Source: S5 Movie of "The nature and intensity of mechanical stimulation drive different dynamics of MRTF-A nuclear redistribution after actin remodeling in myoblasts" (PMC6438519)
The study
The authors apply local force (magnetic tweezers) or global stretch to C2C12 mouse myoblasts and follow the actin cytoskeleton and the transcription cofactor MRTF-A, which binds monomeric actin and can move between cytoplasm and nucleus.

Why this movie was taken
It is an example of live imaging of both signals in the same cells during a 10% stretch. Cells sit on a fibronectin-coated elastic PDMS disk; its area is increased by 10% in under 5 s at time 0 and then held constant. Green is MRTF-A-GFP from a transfected plasmid; only the cell on the left expresses it. Magenta is SiR-actin (50 nM), a live dye for filamentous actin that stains all cells and is not rinsed out. Single view, 20x air objective, spinning disk microscope. Nine frames; the printed clock runs from 10 to 89 min, presumably counted from the stretch, so no pre-stretch frame is shown. Scale bar 20 µm.

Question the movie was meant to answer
During a held 10% stretch, do the distribution of MRTF-A-GFP within the cell and the SiR-actin signal change, and if so how and when?

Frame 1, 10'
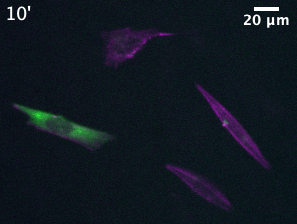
These C2C12 myoblasts grip a fibronectin-coated elastic sheet through integrin adhesions, and their actomyosin bundles pull against it, so stretching the sheet loads the cytoskeleton directly. MRTF-A links that cytoskeleton to transcription. From other work, its RPEL motifs bind actin monomers, which mask its nuclear import signal and favour export. When monomers are used up by polymerisation, MRTF-A accumulates in the nucleus and, with SRF, switches on genes for actin and adhesion proteins. The held 10% stretch tests whether added load shifts this balance, and in which direction.

At 10 min the expressing cell keeps MRTF-A mostly out of its nucleus: the reporter fills the cytoplasm, strongest on either side of a dim central oval that must be the nucleus. This suggests that enough monomeric actin is available to hold MRTF-A back. Without a pre-stretch frame, it could be the resting state or an early response to stretch.

SiR-actin shows filaments concentrated along the edges of the spindle-shaped cells, probably as contractile bundles, and along the concave side and thin tail of the broader, apparently polarised cell. Because the dye remains in the medium, continued uptake could raise its signal without new polymerisation.

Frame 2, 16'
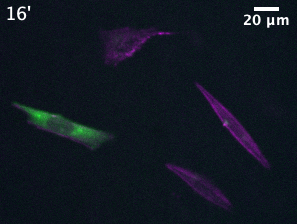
The expressing myoblast keeps MRTF-A in its cytoplasm, with the nucleus still a dim oval between the two bright regions, so import and export show no visible shift over these six minutes of held stretch. In other cells, serum or direct actin drugs can drive MRTF-A into the nucleus within minutes. Here, 16 min after the presumed stretch, the load has caused no such accumulation, probably because enough actin monomer remains to mask its import signal and promote its export. A brief response before 10 min would have been missed.

The filament network also holds: SiR-actin still marks the edges of the spindle-shaped cells and the concave side of the broad cell, without clear brightening or loss. The cells keep their shape and grip, so their adhesions are bearing the load without visible detachment. Dye uptake has not produced an obvious rise either, though six minutes is too short to rule out slow loading.

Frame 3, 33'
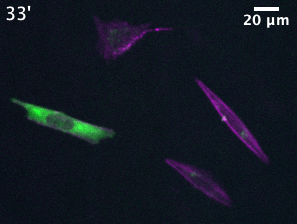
By 33 min, the expressing myoblast still holds MRTF-A out of its nucleus, in the same proportion as before. The cytoplasmic reporter is about half again as bright, but the nuclear signal rises with it and stays near 36% of the cytoplasmic level. Import and export therefore show no net shift, and enough actin monomer probably remains to favour export. A change in export would have moved this ratio, so new synthesis from the plasmid or better focus more likely explains the brightening. Faint perinuclear signal, probably autofluorescence, also becomes clearer in the non-expressing cells, which favours focus as a contributor.

SiR-actin rises by roughly 15–25% in the spindle cells and the expressing cell, and the concave border of the broad cell is marked more strongly. This could reflect bundle reinforcement under load, but dye uptake and focus could do the same. The broad cell also pushes its margin about 6 µm away from its tail as a pointed corner, while the tail stays attached, so its actin is remodelling at what looks like a leading edge.

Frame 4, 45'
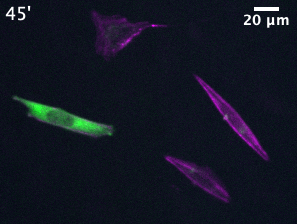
The expressing myoblast still excludes MRTF-A from its nucleus, but less strongly: nuclear reporter rises by about a third while the cytoplasmic pools gain only slightly, so the nucleus goes from about 36% to 44% of the cytoplasmic level. A small net import, as actin monomer falls, would look like this. Perinuclear signal in the non-expressing cells has blurred a little, so a focus shift that mixes in cytoplasmic signal could contribute. However, that signal was as faint or fainter in the broad and lower spindle cells at 10–16 min, when the nucleus was fully dim.

The same cell narrows at one end only. It has drawn in the broad corner near its far end, which loses about a fifth of its width and becomes blunter, while the notched end keeps its side corner. Actomyosin along the edge is probably pulling in weakly anchored membrane there. SiR-actin brightens in both spindle cells, which remain anchored at both tips, and the lower one puts out a small thin protrusion on one flank. The broad cell keeps its concave bundle and tail while its front has moved slightly further forward.

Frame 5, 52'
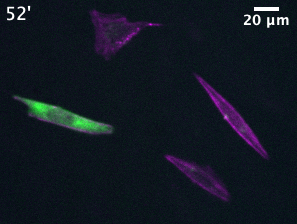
The expressing myoblast now builds up filament signal while its MRTF-A balance shifts little. Its SiR-actin rises by about a quarter overall, more over the nucleus, and traces the lower border more continuously. The two spindle cells, bathed in the same dye, become slightly dimmer, so general dye uptake does not explain the difference. Filament assembly confined to this cell is a good candidate and would use up monomer, but neither monomer nor uptake per cell is measured. A change of focal plane could also add filaments lying above or below the nucleus.

Nuclear MRTF-A has not risen further since 45 min. The cytoplasmic pools have dimmed slightly, which leaves the nucleus at about 47% of their level, within measurement error of the earlier 44%. The partial filling is therefore maintained rather than clearly advanced. A small round spot inside the nucleus, probably a nucleolus, stays dark.

This cell's far end has smoothed, losing its small bright knob, as its edge continues to contract. In the broad cell the concave bundle looks more broken into spots and the tail tip has retracted about 5 µm.

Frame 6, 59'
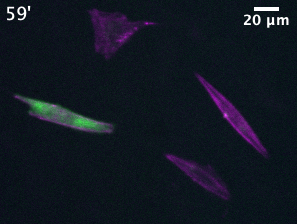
The expressing myoblast continues to lose its contrast between cytoplasmic and nuclear MRTF-A, because the cytoplasmic pools dim by about a quarter and the nucleus by only about a tenth. The nucleus now stands near 55% of the cytoplasmic level and has no clear border. Net import would shift the balance this way, but absolute nuclear signal does not rise, and perinuclear signal fades in the non-expressing cells too, so a focal shift probably dims the whole reporter and blurs the dark nucleolus-like spot. Blur may not be the whole cause: in the lower spindle cell the perinuclear signal is no fainter than at 10–16 min, when this nucleus was distinctly dim.

SiR-actin strengthens further along both borders and across the nuclear region of this cell. Its mean is now about 40% above the 45 min level, while both spindle cells are dimmer than they were then. Because the reporter falls as SiR-actin rises, the gain is not reporter light leaking into the dye channel. Local filament assembly could consume monomer and release MRTF-A, though focus or uneven dye loading may contribute. The broad cell's tail shortens again and its concave bundle becomes more diffuse.

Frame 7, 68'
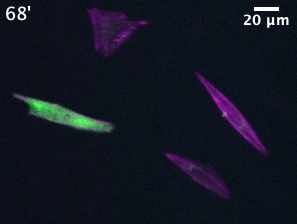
The expressing myoblast now has MRTF-A throughout its nucleus, at about 70% of the cytoplasmic level. The former dim oval has filled in, and two small dark spots, probably nucleoli, stand out within it. Focus is a weaker explanation here: perinuclear signal in the non-expressing cells is sharp again, close to its state at 33 min, when this nucleus held only about 36%. Nuclear reporter has doubled since then while the cytoplasmic pools are little changed, which supports net import. Those pools have also recovered, so their dimming at 59 min was mostly focus, not bleaching or drainage into the nucleus.

Import now probably gains on export because less monomeric actin is bound to MRTF-A. The filament signal fits this: SiR-actin in this cell has risen by about 60% since 45 min, while the spindle cells are at or below their 45 min level. The last step is small and shared by all cells, so part of it is probably focus. The match in timing does not show that filament assembly released MRTF-A.

The spindle cells stay anchored. The broad cell's tail retracts about 7 µm and thickens while its front holds the ground it gained, as when a crawling cell pulls up its rear.

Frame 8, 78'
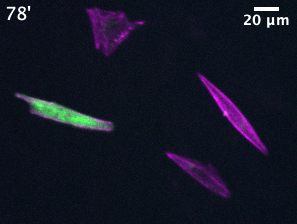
The expressing myoblast takes still more MRTF-A into its nucleus. Nuclear reporter rises by about 30% since 68 min while the cytoplasmic pools barely change on average, bringing the nucleus to about 90% of the cytoplasmic level. The reporter is nearly even along the cell's middle, with dark nucleolus-like spots still breaking it up, while the blunt far end has lost some signal. Import is therefore still gaining on export. Nuclear reporter does not clearly exceed cytoplasmic reporter, so much MRTF-A is probably still monomer-bound or exported. Perinuclear signal in the non-expressing cells has blurred, but only to about its state at 45 min, when the nucleus was at 44%, so focus can exaggerate the evenness without explaining it.

SiR-actin now rises in every cell, by about 40% in the upper spindle cell, 30% in the lower one and the broad cell, and 20% in the expressing cell. A rise shared by all fits dye uptake or a focal plane nearer the basal bundles, although bundle reinforcement under sustained load could add to it. The broad cell strengthens a bundle along its leading edge, opposite the tail, which continues to shorten slightly.

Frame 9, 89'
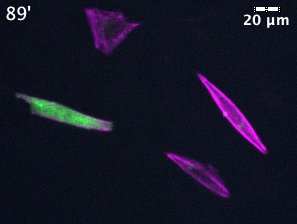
The expressing myoblast still holds MRTF-A in its nucleus at nearly the cytoplasmic level, about 87%. Perinuclear signal in the spindle cells is sharp again, yet the dim oval does not return, so the evenness at 78 min was not mainly blur. The reporter dims slightly throughout the cell, which suggests bleaching or turnover; the nuclear drop is a little larger, but too small to show renewed export.

SiR-actin keeps rising in both spindle cells, by about a quarter in each, and the lower one's edge bundles stand out more clearly. Dye uptake, bundle reinforcement or both would fit. In the expressing cell it now falls over the body and nucleus while the bundles at the blunt end brighten, so its filaments are redistributing toward that end. Even so, this cell's signal remains about twice its 10 min level. Its rise came mainly from 45 to 78 min, overlapping MRTF-A entry, whereas the spindle cells' main rise came after 68 min. The broad cell draws its tail into a short point behind a strengthened front bundle.

The movie thus shows late, partial nuclear entry, building from about 45 min to 78 min. With one expressing cell and no unstretched control, it cannot show that stretch caused it.

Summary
C2C12 myoblasts pull on the sheet through adhesions and actomyosin bundles, so stretch loads their cytoskeleton. From other work, actin monomers bind MRTF-A, masking its import signal and promoting export; fewer monomers allow nuclear accumulation (PMC4963197).

From 10 to 33 min the expressing cell kept MRTF-A-GFP mainly cytoplasmic, with nuclear signal steady near 36% of the cytoplasmic level. It reached about 44% at 45 min, changed little by 52 min, then climbed to about 55% at 59, 70% at 68 and 93% at 78 min, and was still 87% at 89 min. Import had probably gained on export without overwhelming it. This cell also drew in the broad corner at one end, mainly between 33 and 52 min.

SiR-actin rose in two patterns. In the expressing cell it gained about 60% between 45 and 68 min, peaked at 78 min and then fell over the body. The spindle cells, which stayed anchored, gained nothing lasting in that interval and brightened mainly at 78–89 min. The broad cell advanced its front, retracted its tail and built a bundle along the front.

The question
Both signals change. MRTF-A-GFP becomes nearly even between nucleus and cytoplasm, with most of the shift between 52 and 78 min. Perinuclear signal in the non-expressing cells is sharp at 33, 68 and 89 min, so blur alone is unlikely to explain it.

SiR-actin rises in the expressing cell over the same period as MRTF-A entry and before the main rise in the spindle cells. This fits filament assembly using up monomer, but one cell gives a coincidence, not a cause. Dye uptake remains possible: in chick embryos 50 nM SiR-actin left in the medium kept gaining signal relative to background for 28 h (PMC8303455). SiR-actin is also a jasplakinolide derivative, a class that can alter actin dynamics (PMC12684325), so the dye itself might shift the monomer pool.

With no pre-stretch frame, no unstretched control and one expressing cell, stretch cannot be established as the cause, and responses before 10 min are missed. In the study's other 10% stretch movie, two cells show nuclear MRTF-A within 7–23 min and have lost it by 70 min, so this late entry is not a fixed response time.

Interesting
1. The expressing cell narrowed at one end between 33 and 52 min, as MRTF-A began entering its nucleus. Contraction might ease import, or both might follow from actin remodelling. The coincidence is clear, the link speculative. Image nuclear shape in 3D in many cells, with and without a myosin inhibitor such as para-nitroblebbistatin.

2. The broad cell crawled away from its tail: its front advanced about 14 µm, mostly by 45 min, and its tail tip retracted about 28 µm, mostly afterwards, as its concave bundle became spotty and a front bundle strengthened. The movement is clear, its dependence on stretch unknown. Track adhesions with paxillin-mCherry in stretched and unstretched cells.

3. The expressing cell's SiR-actin rose earlier than the spindle cells', although all share dye and stretch; by 89 min these three cells had each roughly doubled or more. Extra MRTF-A might promote actin assembly, or cells might load dye or respond at different times. The order is clear, its cause uncertain. Compare many expressing and non-expressing neighbours, using LifeAct-mCherry or phalloidin after fixation alongside SiR-actin.

